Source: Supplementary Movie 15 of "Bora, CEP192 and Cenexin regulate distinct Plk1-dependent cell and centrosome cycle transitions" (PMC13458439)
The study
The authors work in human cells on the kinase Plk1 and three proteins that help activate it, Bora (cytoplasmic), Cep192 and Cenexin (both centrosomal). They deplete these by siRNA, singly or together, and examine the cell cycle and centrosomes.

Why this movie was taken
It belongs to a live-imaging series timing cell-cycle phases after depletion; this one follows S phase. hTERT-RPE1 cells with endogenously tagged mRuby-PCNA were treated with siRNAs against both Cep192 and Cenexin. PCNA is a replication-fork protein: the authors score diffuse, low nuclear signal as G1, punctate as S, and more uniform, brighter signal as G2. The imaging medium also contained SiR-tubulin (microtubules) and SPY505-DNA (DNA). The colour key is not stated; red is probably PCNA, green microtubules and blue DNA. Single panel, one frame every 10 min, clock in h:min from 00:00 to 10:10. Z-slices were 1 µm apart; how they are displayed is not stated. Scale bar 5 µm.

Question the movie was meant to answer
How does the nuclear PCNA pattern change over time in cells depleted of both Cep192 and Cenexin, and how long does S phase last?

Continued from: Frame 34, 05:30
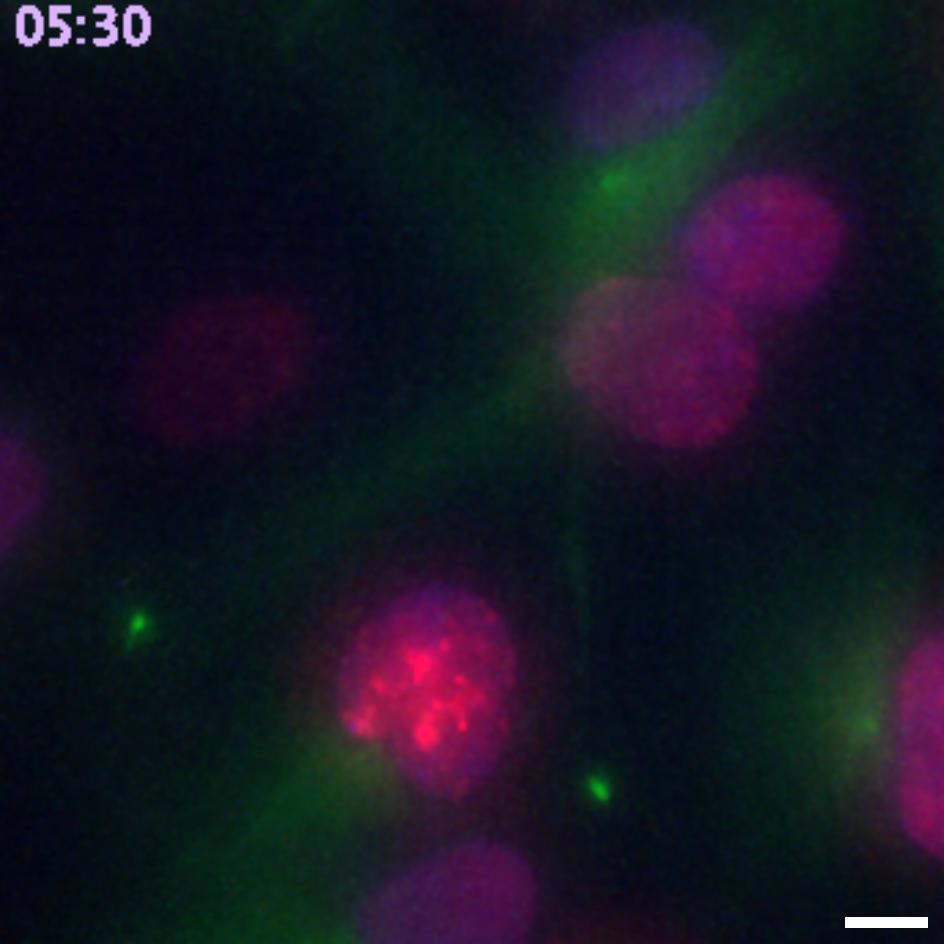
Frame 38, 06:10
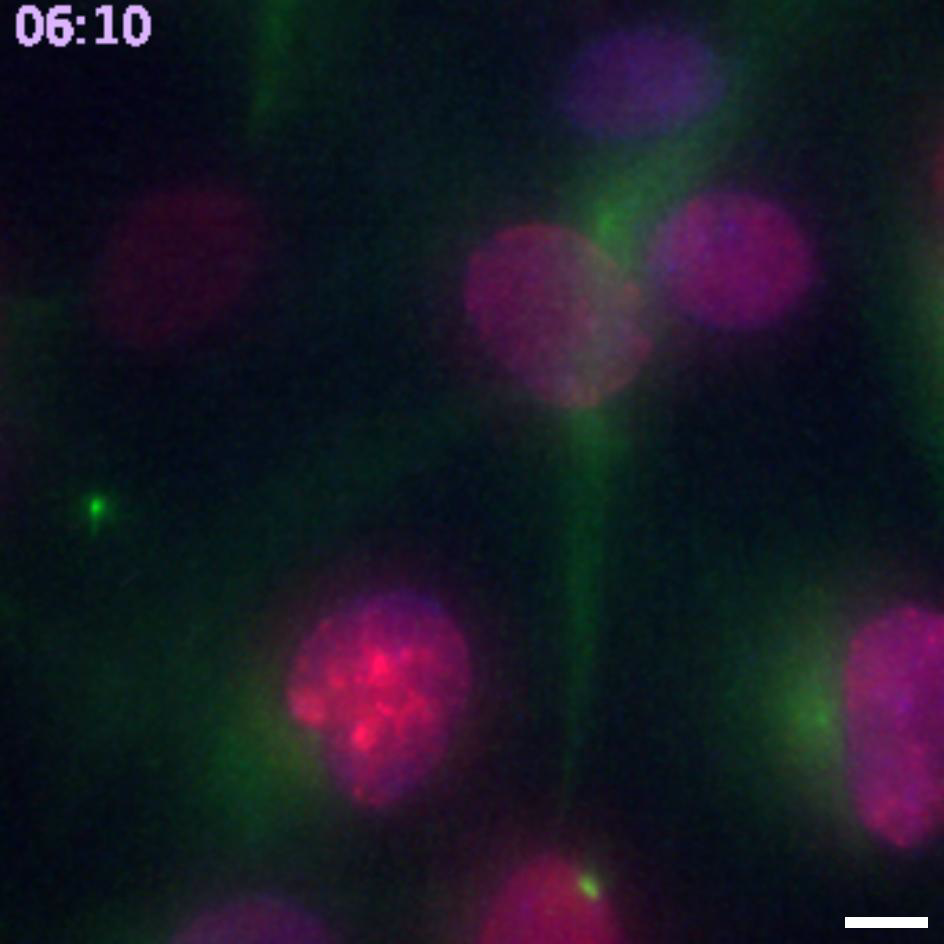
The central cell is still in late S phase and progressing slowly: its largest PCNA clusters, two in the interior and one beside the indentation, persist throughout. Smaller interior foci blur into smoother nucleoplasm, probably as shorter-lived fork clusters finish while large late-replicating domains are still being copied, though focus may add to the softening. Distinct foci have now lasted at least 5 h 50 min, without the even PCNA of G2.

The nucleus at the right edge shows grainy PCNA with small spots at its rim, more like early S than G2. It is the second bright nucleus seen at 00:00: its microtubule focus stayed at the edge of view while the nucleus slipped in and out, and now moves about 3 µm inward with it. That focus is probably a centrosome still organising interphase microtubules, perhaps with residual Cep192. This nucleus was already finely grained at the start, so its early pattern may have lasted for hours.

The tubulin spot left by the first cell's division bridge drifts about 7 µm in the same direction as the dim left nucleus, so a passing cell may be dragging this midbody remnant. The other spot moves about 6 µm to overlap a PCNA-rich nucleus entering from below; attachment is uncertain. A tapering microtubule-filled process lengthens and strengthens below the large upper nucleus, fitting cell migration.

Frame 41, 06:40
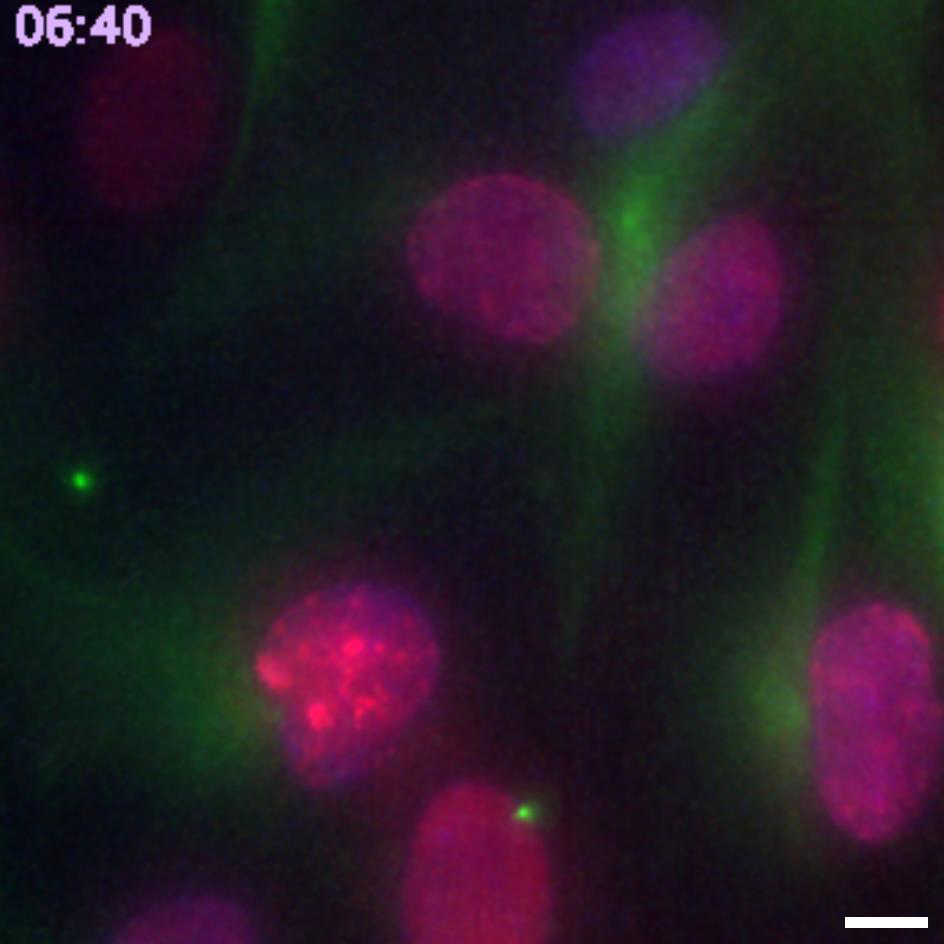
The central cell is still copying late-replicating DNA, and its biggest fork clusters are long-lived. The two interior PCNA clusters and the patch beside the indentation all persist, while small foci around them look crisper at 06:40, which may be partly focus. Distinct foci have now lasted at least 6 h 20 min, without the even PCNA of G2. The large right-hand nucleus stays finely grained with a few brighter rim spots, still favouring early S.

The dim left nucleus travels about 9 µm while the midbody remnant near it moves only about 2 µm, so this cell is not carrying the remnant. The other tubulin spot keeps close to the nucleus entering from below as both advance, suggesting that cell carries it. That nucleus has bright, smooth PCNA, fitting G2, though very early S is possible.

The tapering microtubule process shortens and fades as the large upper nucleus moves about 5 µm away from it, probably protrusion retraction during migration.

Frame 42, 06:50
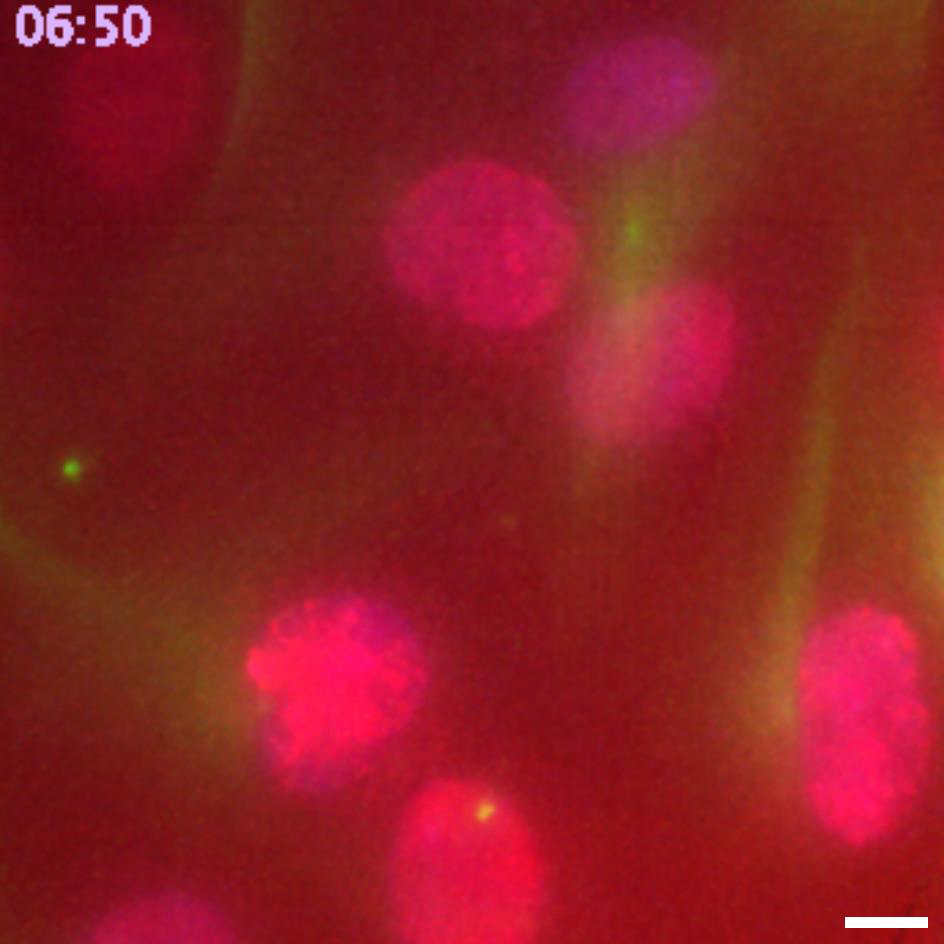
The central cell is probably still in late S phase. PCNA stays concentrated in its nuclear interior and in the patch beside the indentation, with a grainy rim, rather than spreading evenly as in G2. The individual clusters can no longer be separated, because signal in the PCNA channel rises across the whole field, including between cells. That points to a change in illumination or background, so the apparent brightening of every nucleus should not be read as PCNA accumulation or G2 entry. If replication continues, foci have lasted about 6 h 30 min.

The smaller of the paired upper nuclei travels about 5 µm and now overlaps the microtubule bundle, while the compact microtubule focus barely moves. The nucleus is probably sliding past a neighbour's microtubules, or being moved relative to its own centrosome; without cell outlines, the focus's owner is uncertain.

The tubulin spot shifts about 2 µm across the lower nucleus, which itself moves less than 1 µm. This fits a remnant loosely held on or inside that cell, not one fixed to the nucleus.

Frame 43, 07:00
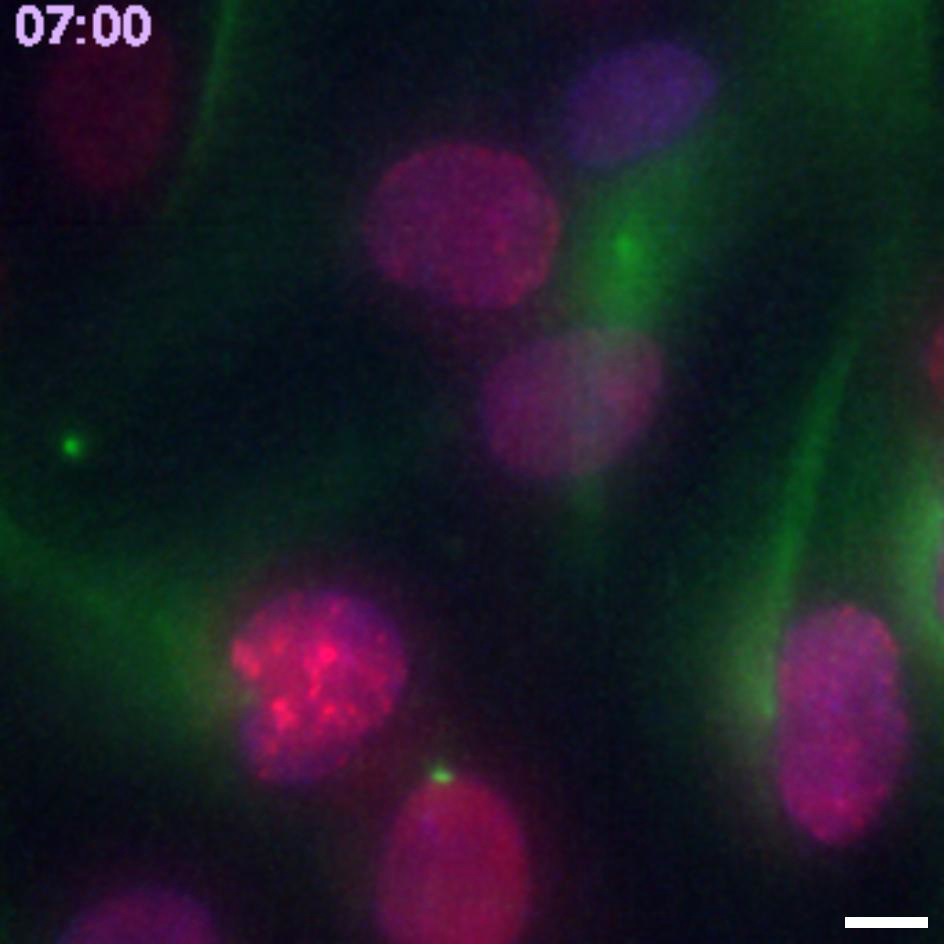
The central cell is still in late S phase: as the field-wide rise in PCNA-channel signal disappears, its coarse replication clusters reappear in the interior and beside the indentation, with smaller foci between them. Its forks therefore stayed grouped through the bright frame, and distinct foci have now lasted about 6 h 40 min, without the even PCNA of G2. The other nuclei also return to near their earlier levels, confirming that the brightening was not PCNA accumulation.

The large right-hand nucleus keeps its fine grain and small rim spots, still favouring early S. A small tubulin focus is now clear against its side, at the base of the microtubule process, and is probably that cell's centrosome.

The smaller upper nucleus travels another 5 µm or so across the microtubule bundle, while the compact focus shifts only about 1 µm. The tubulin spot on the lower cell slides about 3 µm to its nuclear tip, again fitting a loosely held midbody remnant.

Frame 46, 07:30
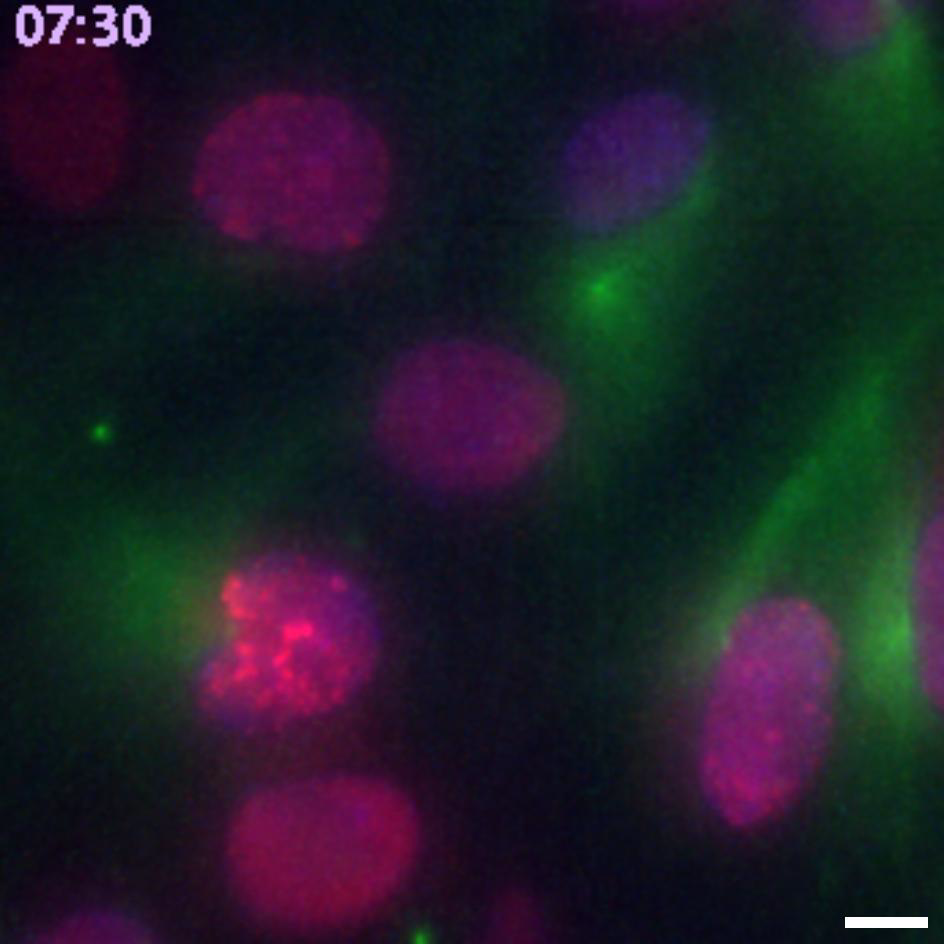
The central cell remains in late S phase, its forks still concentrated in long-lived clusters. The main interior PCNA clusters and the patch beside the indentation persist while the nucleus travels about 3 µm. Smaller foci also remain, so late-replicating chromatin is probably still being copied. Distinct foci have now lasted about 7 h 10 min, without the even PCNA of G2. The right-hand nucleus stays finely grained as it moves and tilts, still favouring early S. The large upper nucleus migrates about 11 µm and shows a few small rim spots, a possible sign of S-phase entry that later frames must confirm.

The smaller upper nucleus slides clear of the microtubule bundle, while the compact focus shifts about 3 µm alongside the dim nucleus above it. The focus is therefore probably that cell's centrosome, with the other nucleus merely passing over or under its microtubules.

The tubulin spot crosses the lower nucleus and separates from it as the nucleus moves about 8 µm sideways, so my idea that this cell carries the remnant is now weaker.

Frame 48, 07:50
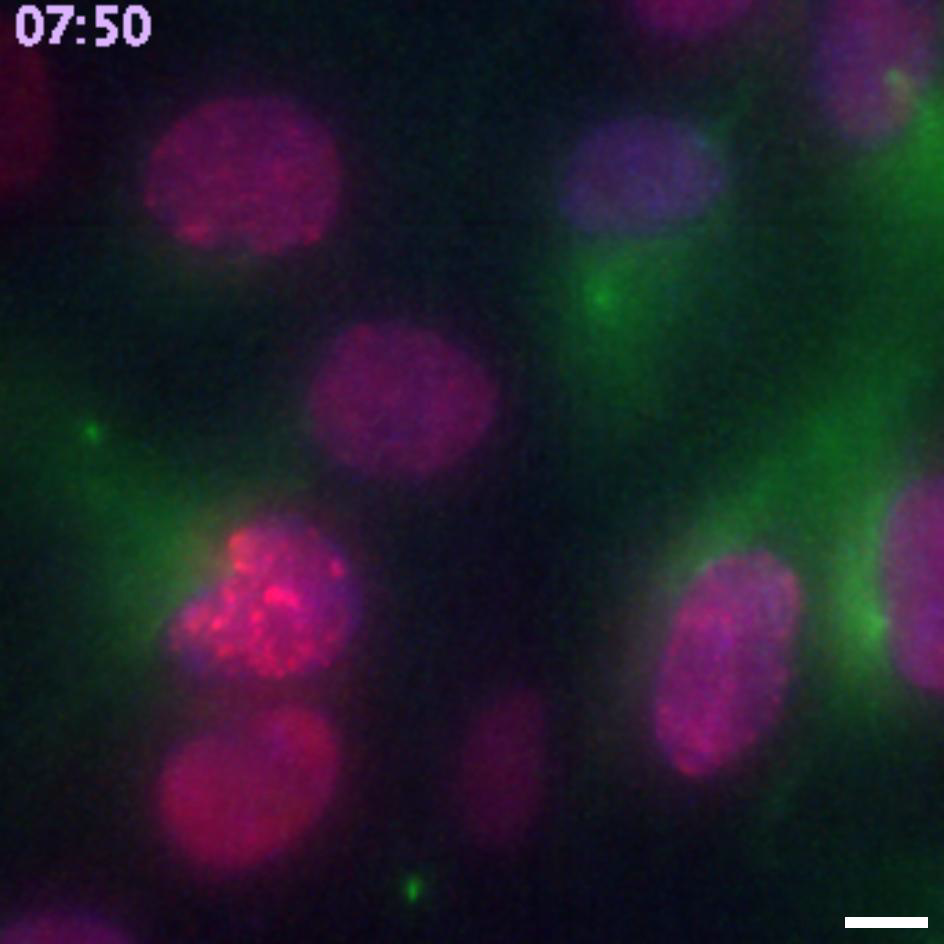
The central cell is still in late S phase, with its forks held in stable, slow-to-finish clusters. The bright interior PCNA cluster, the patch beside the indentation and a separate rim focus keep their relative positions as the nucleus moves about 2.5 µm, so late-replicating domains are probably still being copied. Distinct foci have now lasted about 7 h 30 min, without the even PCNA of G2.

The large upper nucleus has probably begun S phase: its lower-rim PCNA spots persist as it migrates, over a fine grain. The right-hand nucleus also stays finely grained, fitting early S.

The lower nucleus keeps bright, smooth PCNA, strengthening G2. It moves about 6 µm towards the central nucleus and is indented on that side by 07:50, perhaps by contact or cytoskeletal force.

The tubulin spot ends farther from this nucleus, weakening further the idea that this cell carries it. The upper dim cell's microtubule focus stays beside its nucleus, supporting a centrosome.

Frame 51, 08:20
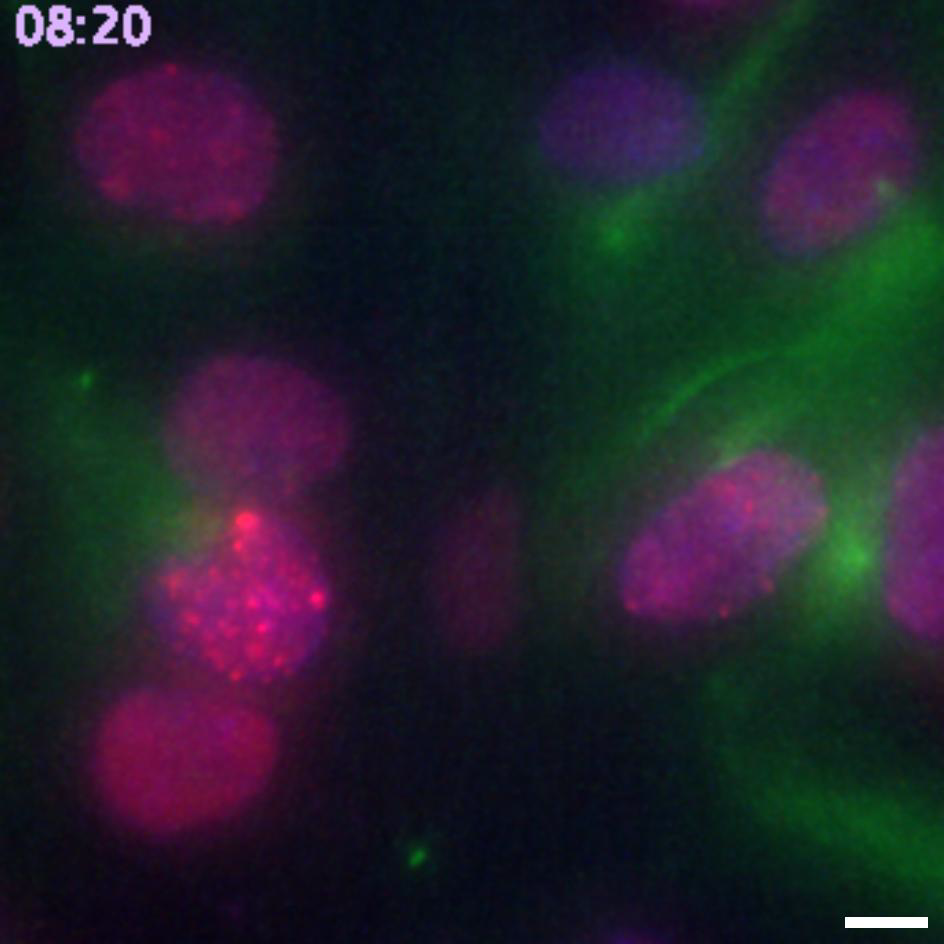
The central cell is still in late S phase, but its replication pattern is breaking up. By 08:10–08:20 the large interior PCNA cluster has resolved into separate rounded foci on dimmer nucleoplasm, while the site beside the indentation and the rim focus stay brightest. Fork clusters are probably finishing one by one as the last heterochromatic domains are copied, though a focus shift could also sharpen the spots. Distinct foci have lasted about 8 h, without the even PCNA of G2.

The large upper nucleus now shows PCNA spots inside as well as at its rim, strengthening S phase. The right-hand nucleus rotates, moves about 7 µm and gains clearer rim and internal spots, suggesting it is advancing through early S.

The lower nucleus stays smooth, fitting G2. Its indentation does not heal but broadens into a shallow notch that still faces the central nucleus, so crowding by that neighbour probably keeps it bent.

The upper dim cell's microtubule focus again moves with its nucleus, supporting a centrosome. The focus near the right edge now lies between two nuclei, so its owner is uncertain.

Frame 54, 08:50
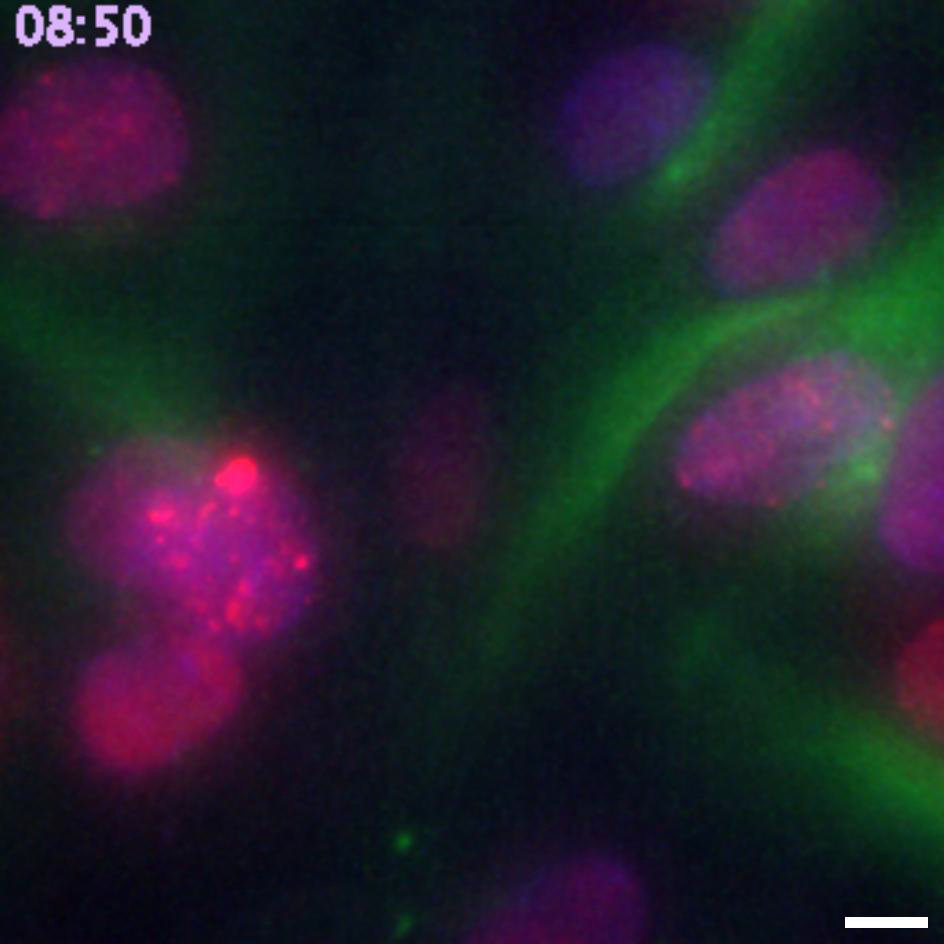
The central cell is approaching the end of S phase, with PCNA massing at one very large replication domain. The site beside the nuclear indentation grows from about 1.5 to 2.5 µm across and becomes by far the brightest focus. Neighbouring nuclei do not brighten with it, so this is local PCNA accumulation, probably many forks firing together in a compact late-replicating block, perhaps satellite heterochromatin or an inactive X; in other RPE1 cells, which are female, PCNA highlights the inactive X as it replicates in late S (PMC3498190). The upper-left nucleus earlier had a similar dominant focus before turning smooth. Meanwhile the nuclear centre loses foci, leaving clusters mainly around the periphery. Distinct foci have lasted about 8 h 30 min, without the even PCNA of G2.

The cell above migrates until its smooth nucleus overlaps the central one. The lower nucleus also stays smooth, supporting G2, but tapers toward its neighbour, so crowding probably deforms it. The large upper and right-hand nuclei keep their spots, consistent with continuing S phase. The focus near the right edge moves with both adjacent nuclei, leaving its owner unresolved.

